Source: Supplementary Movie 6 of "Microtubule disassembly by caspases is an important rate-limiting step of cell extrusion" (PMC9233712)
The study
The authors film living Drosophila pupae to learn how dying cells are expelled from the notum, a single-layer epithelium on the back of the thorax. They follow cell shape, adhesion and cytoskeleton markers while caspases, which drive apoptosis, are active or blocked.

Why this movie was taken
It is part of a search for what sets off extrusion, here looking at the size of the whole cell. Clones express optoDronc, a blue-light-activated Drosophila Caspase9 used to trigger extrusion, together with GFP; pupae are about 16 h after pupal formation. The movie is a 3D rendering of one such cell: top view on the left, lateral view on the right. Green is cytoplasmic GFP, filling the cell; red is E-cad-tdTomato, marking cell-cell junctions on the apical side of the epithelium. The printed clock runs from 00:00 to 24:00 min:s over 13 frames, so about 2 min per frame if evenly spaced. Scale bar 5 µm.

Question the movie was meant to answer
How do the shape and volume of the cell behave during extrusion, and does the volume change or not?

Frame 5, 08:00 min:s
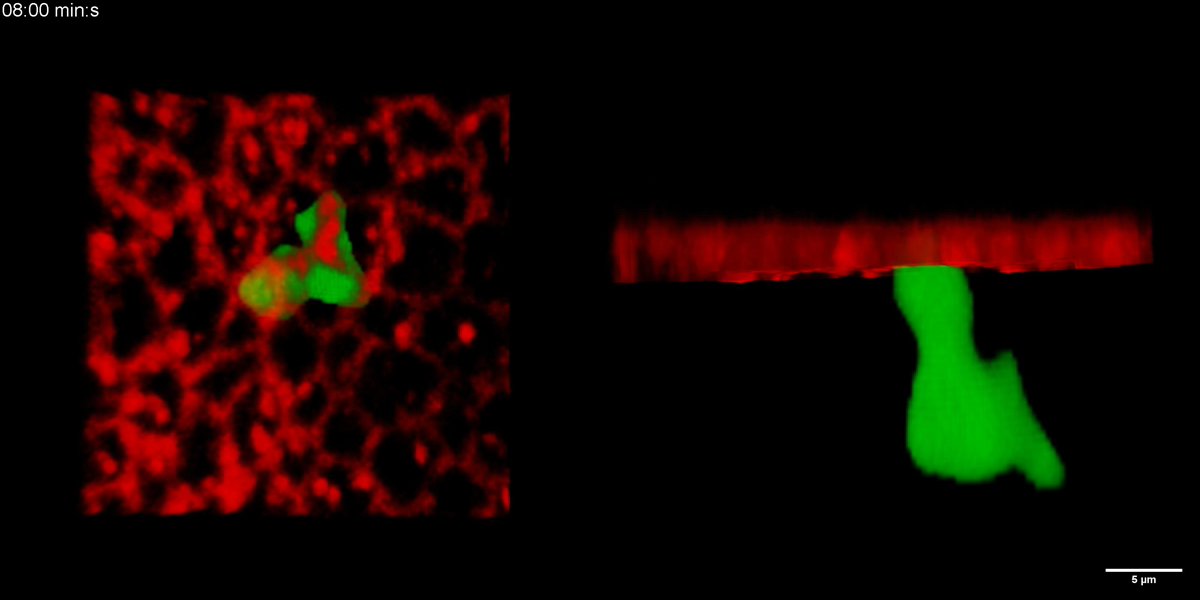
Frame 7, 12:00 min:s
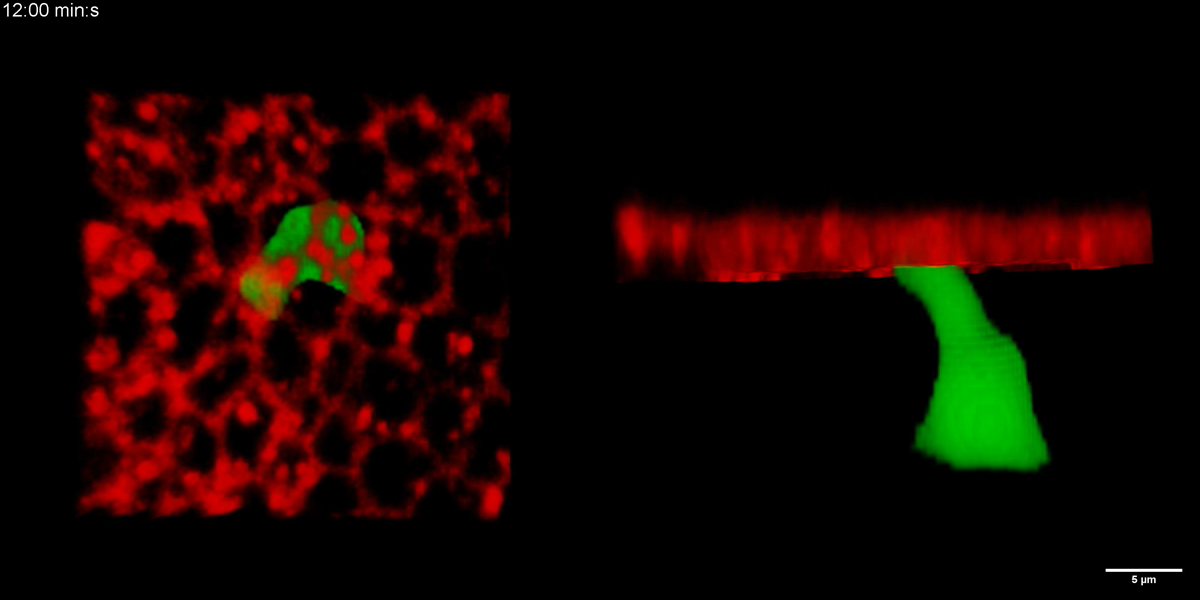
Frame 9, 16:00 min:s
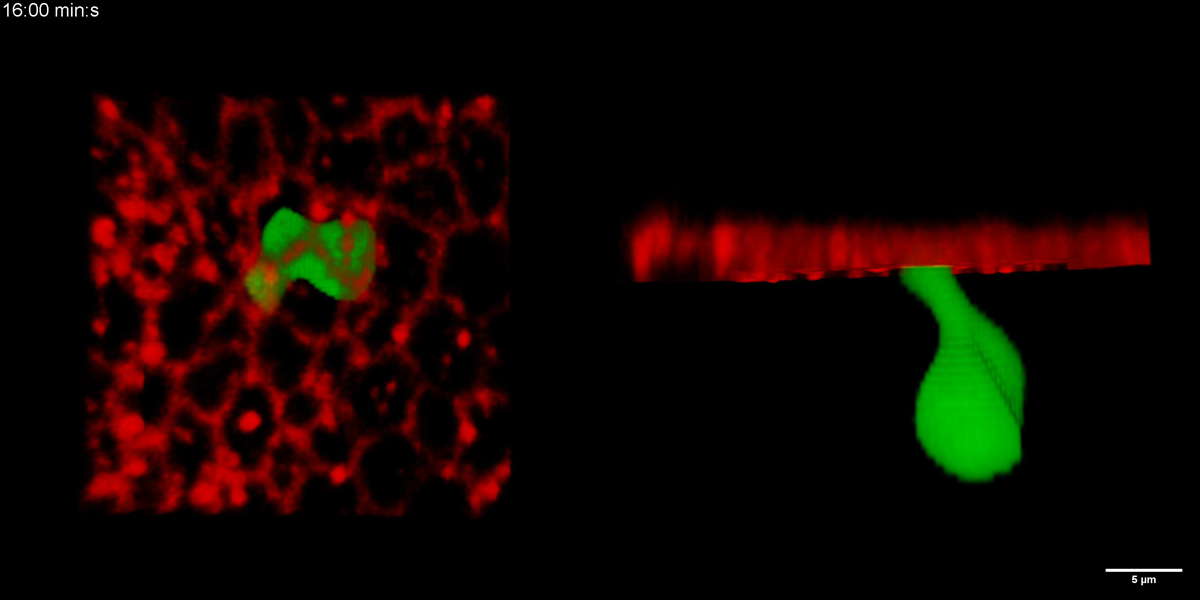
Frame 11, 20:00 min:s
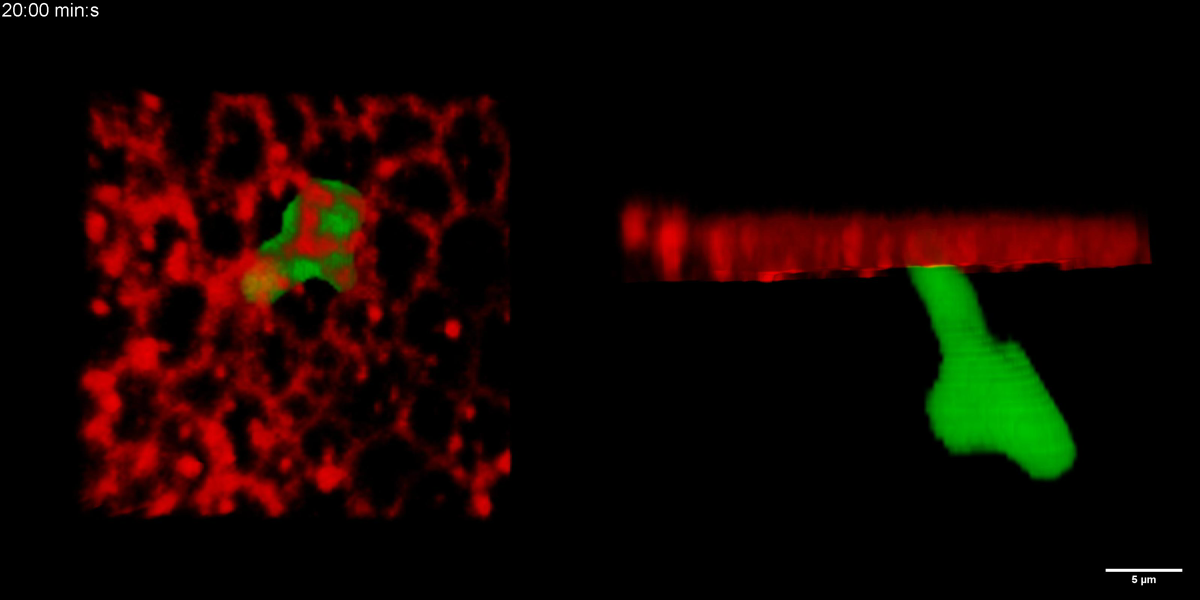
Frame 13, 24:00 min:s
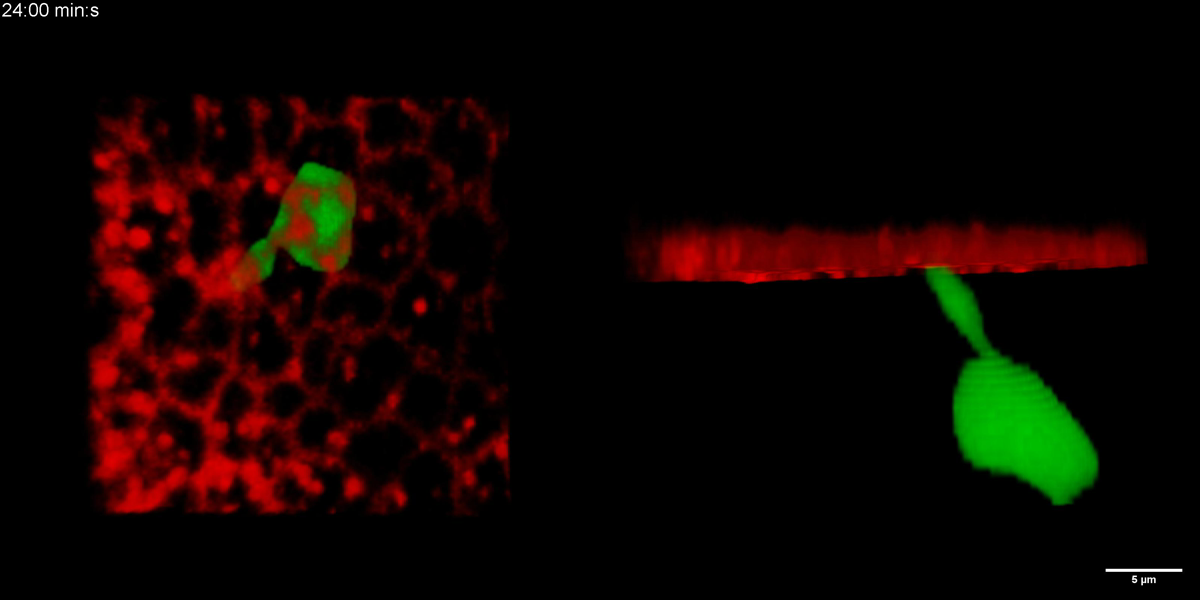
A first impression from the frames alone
The narrowest point moves from the apex to the stalk–body junction, leaving a lens-shaped bead in the stalk. Seen: at 22:00 the stalk widens smoothly into the body. By 24:00 it is pinched to under 1 µm where it meets the body and narrow again at the apex, with a wider section of about 2 µm between, and the lower pinch is also visible from above. A single apical purse string would put the tightest point at the junctions. Inference: a second constriction may act several µm below the E-cadherin belt, either from neighbours meeting under the apex or from the cell's own ring. Alternatively, a stretched cytoplasmic tube may be forming beads under tension, as membrane tubes can do when they pearl.

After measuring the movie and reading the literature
Dying cell's neck pinches well below junctions
In the last frame of the movie, the thin neck joining one dying fly cell to the tissue surface is narrowest about 5 µm below the visible top of the cell, where it meets the cell body; this is one cell at one time point in a thresholded rendering, and its cause is untested.

First, what could not be tested: nothing in this movie labels membrane, myosin, nucleus or neighbours, raw stacks are not available, and filming stops before the cell separates. The cause of the pinch is therefore untested, and a second lateral example argues against generality.

A dying cell leaving the fly notum sinks basally while a thinning stalk ties it to the junctions. The first reader noted that in the final frame this stalk is tightest where it meets the body, with a swelling above, and suggested a second constriction.

The deep pinch is present in the rendering, in 1 of 13 frames of this one cell. It measures about 0.8 µm (0.56-0.99 µm with threshold) and lies 5.1-5.3 µm below the visible top at three thresholds. It is visible from above too, though both views share one segmentation. In the previous frame the stalk was a smooth tube of about 2 µm. Green intensity dips at the pinch without breaking, and frames are not repeated.

Two parts of the description weaken. The minimum does not migrate from the visible apex: it lies below it in 13 of 13 frames, including a waist 4-6 µm down in frames 2-6, though the margin is small in frames 11-12. The 'lens-shaped bead' has a sharp lower boundary, but its upper narrowing is only 1.6 against 2.1 µm, where green is cut off at the red slab. The true apex is hidden.

The most economical inference is that a thin stalk necks at the shoulder of a body that has moved basally. Against it, stalk volume was flat in frames 9-11 before dropping abruptly. A cell labelled with EB1-GFP shows its nucleus sinking and apex tapering, but no deep pinch: 1 of 2 lateral cells. A subapical ring, neighbours closing beneath the apex, and segmentation of a thin process all remain open. The paper's late myosin ring is measured in projections around the E-cadherin plane, which say nothing about 5 µm depth. Three other movies had no lateral view.

The source prints this frame as the t=0 panel of Supplementary Fig 2d, with a mark beside the neck, and calls the arrows apical volume reduction. No neck width, depth or second constriction appeared in the passages read. The nearest outside process is apical abscission of chick neurons. What remains new is one measured pinch in one apoptotic cell. The decisive test is the other cells behind Supp Fig 2d (n=13), plus a membrane label followed past separation.

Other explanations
1. Subapical actomyosin constriction or abscission in the dying cell, as in chick neurons: about 20%. For: abrupt deep pinch; a late supracellular myosin ring in the last 10 min and bright myosin at closure in Movie 2. Against: that signal is measured in local projections around the E-cad plane; no ring is shown at 5 µm depth; EB1 cell has no pinch. Test needed, not possible here: myosin in lateral view.
2. Neighbours meeting beneath the apex: about 15%. For: neighbour lamellipodia seal beneath apoptotic MDCK cells. Against: that is apical extrusion in culture; no neighbour label here. Test needed, not possible here: labelled neighbours.
3. Segmentation or resolution: about 15% for creating the pinch, more for its exact width. For: the green is 'segmented cell volume', a 0.6-1 µm neck is near confocal axial resolution (established knowledge), and width changes 1.8-fold with threshold. Against: position holds at three thresholds and the pinch shows in both views, but both views come from one segmentation, so they are not independent of it.
4. Pearling or early apoptotic fragmentation: about 5%. For: later beading in Movie 14 clones. Against: one swelling, no periodicity, one frame.

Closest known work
PMC9233712 (source; opened): same cell and same pinched frame printed; pinch site not measured or discussed.
PMC5653239 (nearest outside paper, opened): chick newborn neurons constrict sub-apically, form a thinned membrane bridge and shed an apical particle, dependent on actomyosin and microtubules. Same: narrowing below the apex with cytoplasm above. Differs: vertebrate, non-apoptotic, mechanism and shedding shown; neither is shown here.
PMC6224566 (opened): Src-transformed zebrafish cells split apico-basally by a pseudo-cytokinetic ring at junctions.
PMC7810754 (opened): apoptotic MDCK extrusion with neighbour lamellipodia and purse-string; apical extrusion, no neck profile.
PMC10171865 (abstract only): apical constriction in ingressing mouse cells.
What is left as new: a measured pinch about 5 µm below the visible top in one apoptotic notum cell, in one frame.

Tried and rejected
Rejected: that the narrowest point starts at the visible apex (13 of 13 frames against, a check, with small margins in frames 11-12). Rejected: repeated frames, or an effect of one threshold. Tried: finding the pinch in Movies 2, 13 and 14; no lateral view. Top-view skeleton width was noisy, used only as rough support. Whole-cell volume by rotation swung from 284 to 556 µm³, so it is unreliable; only the stalk trend is quoted. Searches on fly extrusion gave no report of the pinch in titles or abstracts. Corrected on review: stalk loss is not steady, top-view width is less certain, and the two views share one segmentation.

